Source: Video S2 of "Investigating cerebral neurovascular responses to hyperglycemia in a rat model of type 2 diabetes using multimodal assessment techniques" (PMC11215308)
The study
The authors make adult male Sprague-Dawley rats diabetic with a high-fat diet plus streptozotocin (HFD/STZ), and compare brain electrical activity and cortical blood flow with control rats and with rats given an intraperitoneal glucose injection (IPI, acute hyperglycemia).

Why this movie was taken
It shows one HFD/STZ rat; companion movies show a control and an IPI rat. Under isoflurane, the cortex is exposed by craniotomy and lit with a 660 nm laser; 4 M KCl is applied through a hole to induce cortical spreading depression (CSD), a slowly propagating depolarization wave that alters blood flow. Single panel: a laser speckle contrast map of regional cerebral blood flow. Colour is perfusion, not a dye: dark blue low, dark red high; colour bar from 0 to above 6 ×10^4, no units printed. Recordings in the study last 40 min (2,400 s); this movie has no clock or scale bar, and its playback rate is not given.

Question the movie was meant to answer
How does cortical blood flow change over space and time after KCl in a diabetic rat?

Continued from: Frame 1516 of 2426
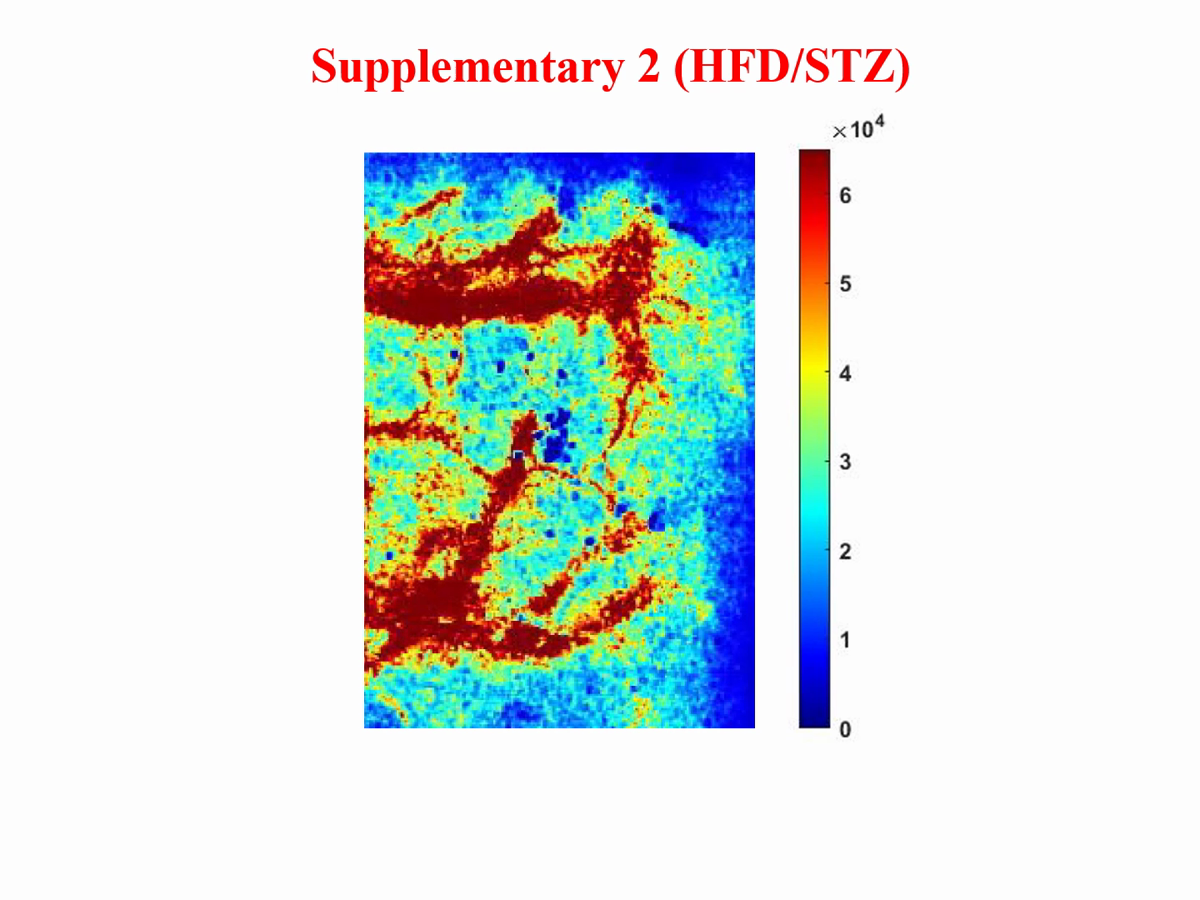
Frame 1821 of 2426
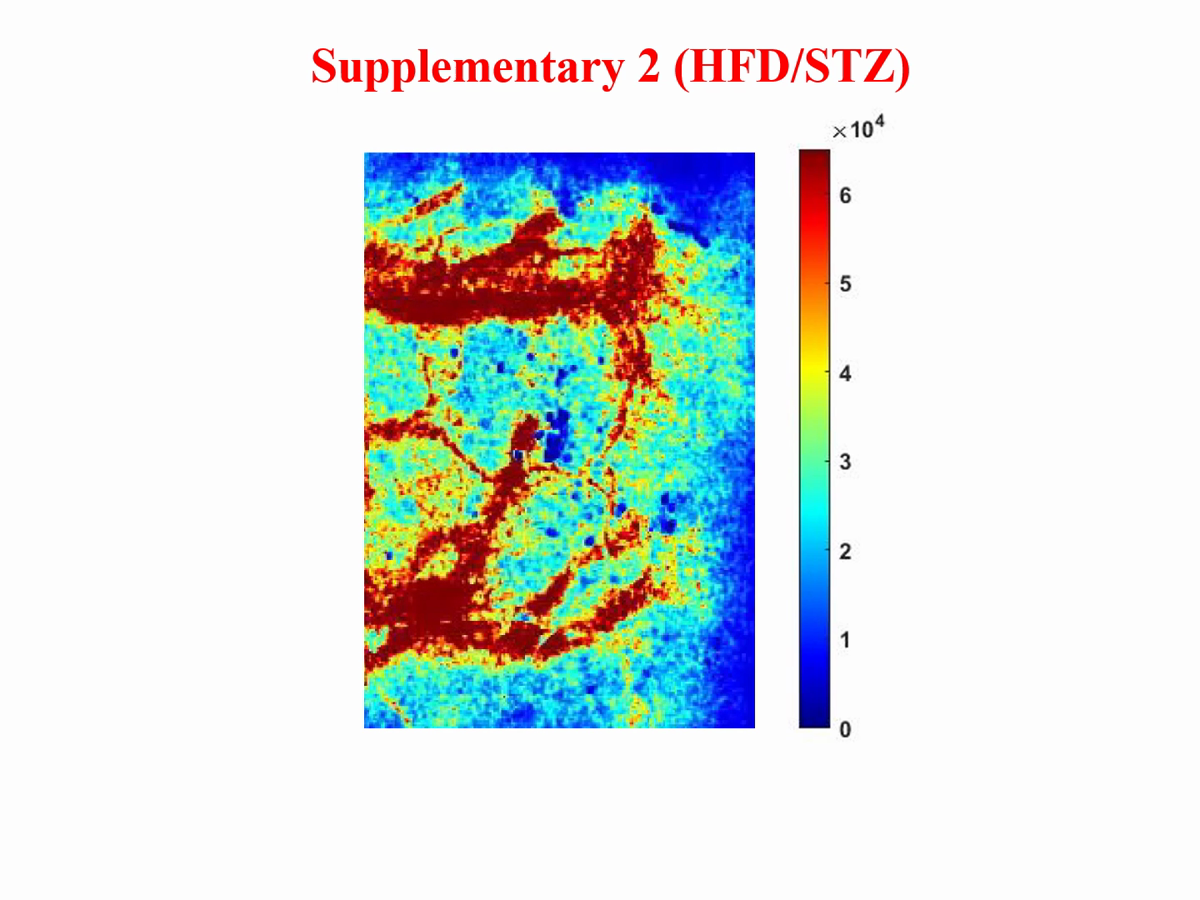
The diabetic cortex stays close to its late baseline, with no second hyperemic wave and no general oligemia. Parenchyma between the trunks remains mostly near 2.3–3.8 ×10^4, changing by only a few percent, so arteriolar tone across the tissue is essentially settled at a flow roughly 1.2–1.6 times the starting level. That persistence suggests either incomplete return of tone or a lasting shift in the optical baseline.

The winding arteriole and the descending branch stay open through the interval. Gaps along the descending branch's lower course, as at frame 1669, appear in single frames and are filled in the next, so they do not show vasomotion. With both vessels steady, nothing here tests whether they join at an anastomosis.

The middle lateral margin rises a little more, to about 1.7, roughly half its starting level. A slow, smooth climb would suit tissue recovering from a local oligemia, but fluid thinning at the window's edge would look the same.

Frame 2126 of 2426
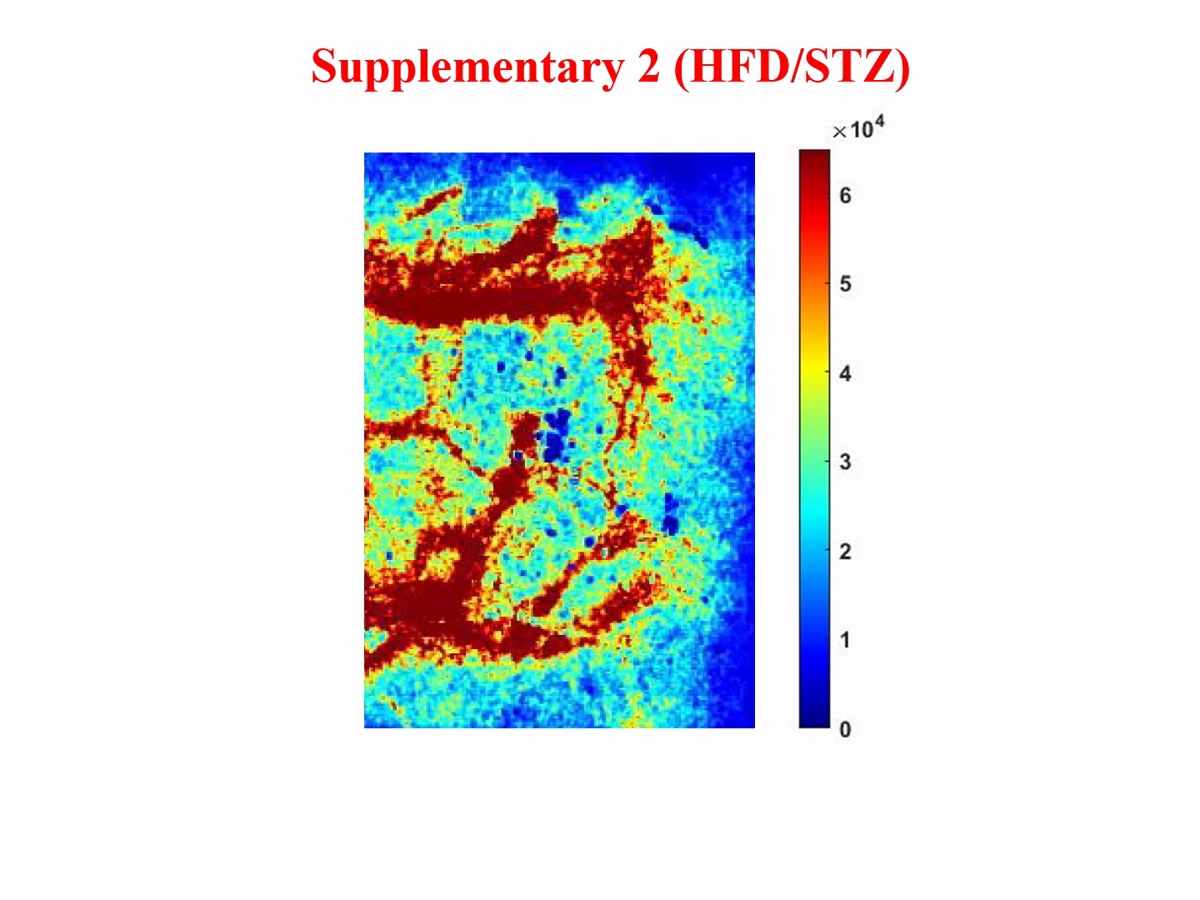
The diabetic cortex remains near its late baseline, with no second hyperemic wave and no general oligemia, so arteriolar tone across the tissue has probably settled. Parenchyma between the trunks stays near 2.4–3.8 ×10^4, about 1.3–1.6 times its starting level. The surge has therefore not given way to the low flow that typically lasts more than 30 minutes in healthy rats (PMC6856663), some 27 minutes after it began if a frame is one second. Whether diabetes explains that cannot be judged from this animal alone, and a shift in the optical baseline could hide a mild deficit.

The small pial vessels do not visibly change. The winding arteriole and the descending branch are open at every stage, and the thinning each seems to show in a single frame, as at 2126, is gone in the neighbouring ones. Their supply to the tissue is steady, which fits the steady parenchymal flow.

The middle lateral margin climbs slightly, to about 1.9, still well below its start of about 3.2.

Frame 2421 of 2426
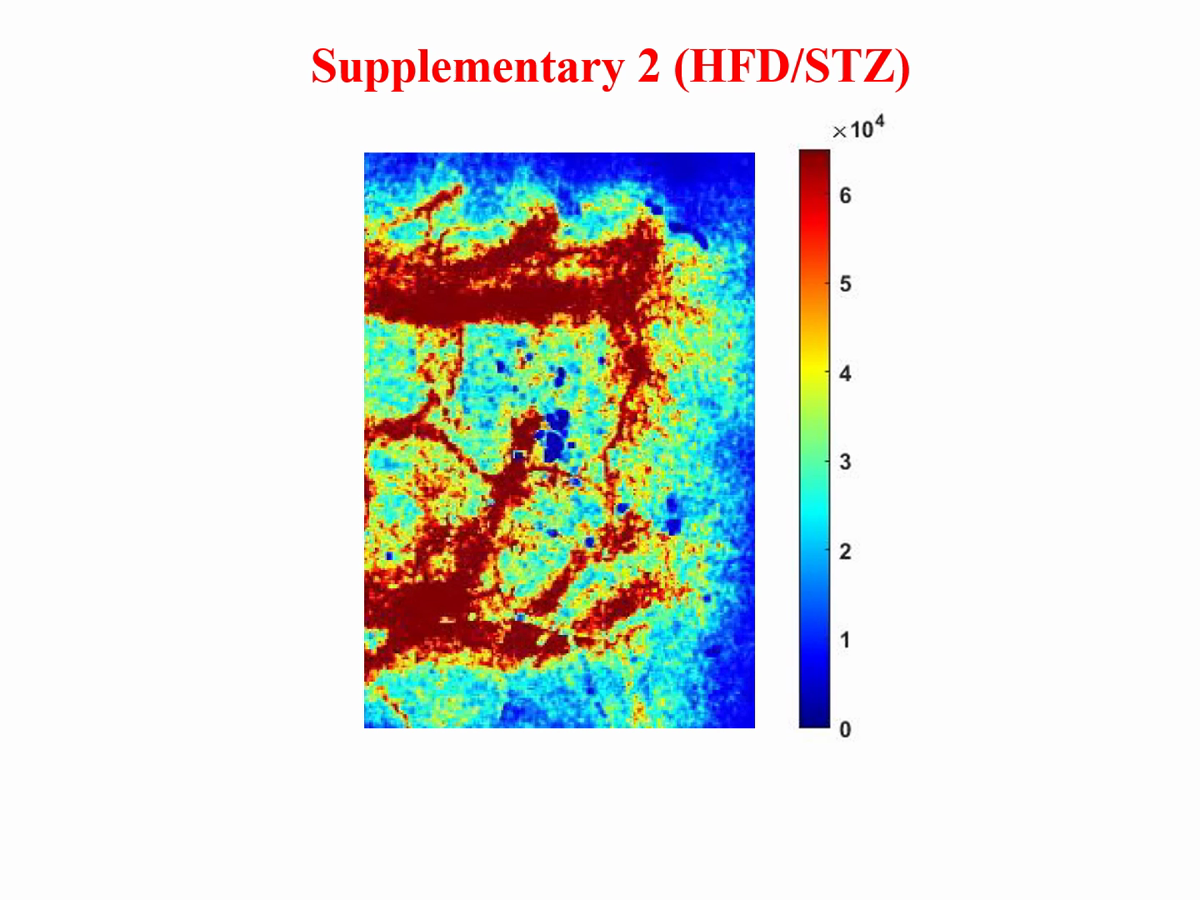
The diabetic cortex ends the recording without general oligemia or a second travelling hyperemic wave. Over roughly the last 200 frames, parenchyma rises slightly and together across the field, by about 5–10%, to about 2.5–4.1 ×10^4. Because the rise has no front, slow relaxation of arteriolar tone, a small rise in perfusion pressure or optical drift is likelier than a new wave.

The winding arteriole, the descending branch and the thin vessel between the upper trunk and the winding arteriole's stem are all well filled at frame 2421, as they have been since the last narrowing near frame 796. The lateral margin continues its slow climb and reaches about 2.1 at its middle, about two thirds of its starting level. Tissue there has gone from surge to deficit and partly back, which would fit a local oligemia, but fluid clearing from the window's edge cannot be excluded.

Overall, this cortex shows one clear lower-to-upper hyperemia with a long, shallow tail, and one pial arteriole that narrows three times, of which only the second accompanies a surge in the window. Whether diabetes changes the number of waves or the later oligemia cannot be decided from this animal alone.

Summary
In this diabetic cortex, pial vessels feed and drain a capillary bed too fine to resolve, and arteriolar muscle sets tissue flow. KCl should depolarize neurons and glia in a spreading wave that arterioles answer. Times assume about one second per frame. At rest, most parenchyma reads about 1.5–2.8 ×10^4, and the lateral margin about 3. A winding, probably arteriolar vessel narrows at about frames 71–126 without a surge. Hyperemia starts at about 376–391 in the lower lateral cortex; the winding vessel then collapses along its whole length between 401 and 406 and reopens by 461, as hyperemia reaches the tissue beside its stem. The hyperemia spreads upward, recruiting tissue between the trunks by 451 and the top of the window by 496–521, where it peaks near 546. Arterioles probably dilate in sequence, then regain tone more diffusely. By 601 tissue reads about 3–4.5, and it eases to about 2.4–4, still above its start, by the end. The winding vessel narrows a third time at about 781–816, again without a surge. No second travelling hyperemia appears.

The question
The movie answers this partly. It clearly shows one regional hyperemia travelling from lower to upper cortex over roughly two minutes, raising tissue flow to about 2–2.6 times rest, peaking in the same order (about 451–546) and leaving a long tail 1.3–1.6 times above rest. It shows no clear initial tissue dip and no general oligemia. The lateral margin is the exception: it falls abruptly at 461–521, to a third of its start, and climbs only partly back, but pooled fluid could explain that. Saturation hides the peak size in and beside the large vessels. The moment of KCl application is not visible and no electrical trace confirms depolarization, so latency and the link to CSD are inferred. In the companion movies of equal length, the control cortex shows six hyperemic waves, 275–375 frames apart, and the acute-hyperglycemia cortex four, 505–630 apart; the first peaks there near frames 146 and 181. One animal per group cannot show that diabetes delays or reduces waves. Neither companion falls clearly below its starting flow either, so the missing general oligemia is not peculiar to this diabetic rat.

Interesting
The winding vessel collapses while lower tissue flow rises (frames 406–450). The loss occurs everywhere along it within five frames, far faster than the hyperemia spreads, so its feeding artery may have narrowed or constriction may have been conducted along it. I am confident in the loss of signal, less so in constriction, since diameter is not measured. Two-photon diameter imaging with extracellular potassium recording would test this.

The same vessel narrows at about 71, 403 and 781, intervals of about 330 and 380 frames, close to the spacing of waves in the control movie. I speculate that KCl evoked several depolarizations of which only one invaded this window; spontaneous constriction is the alternative. Electrodes near the KCl hole and in the window would separate these.

The lateral margin's surge ends abruptly and it stays low, whereas central and upper flow declines over hundreds of frames. Oligemia confined to this tissue could explain it, but the low zone has a smooth edge, crosses several vessels' territories and appears as a bubble moves, so my confidence is low. Tissue oxygen or laser Doppler probes in both regions, with the window kept clear, would help.

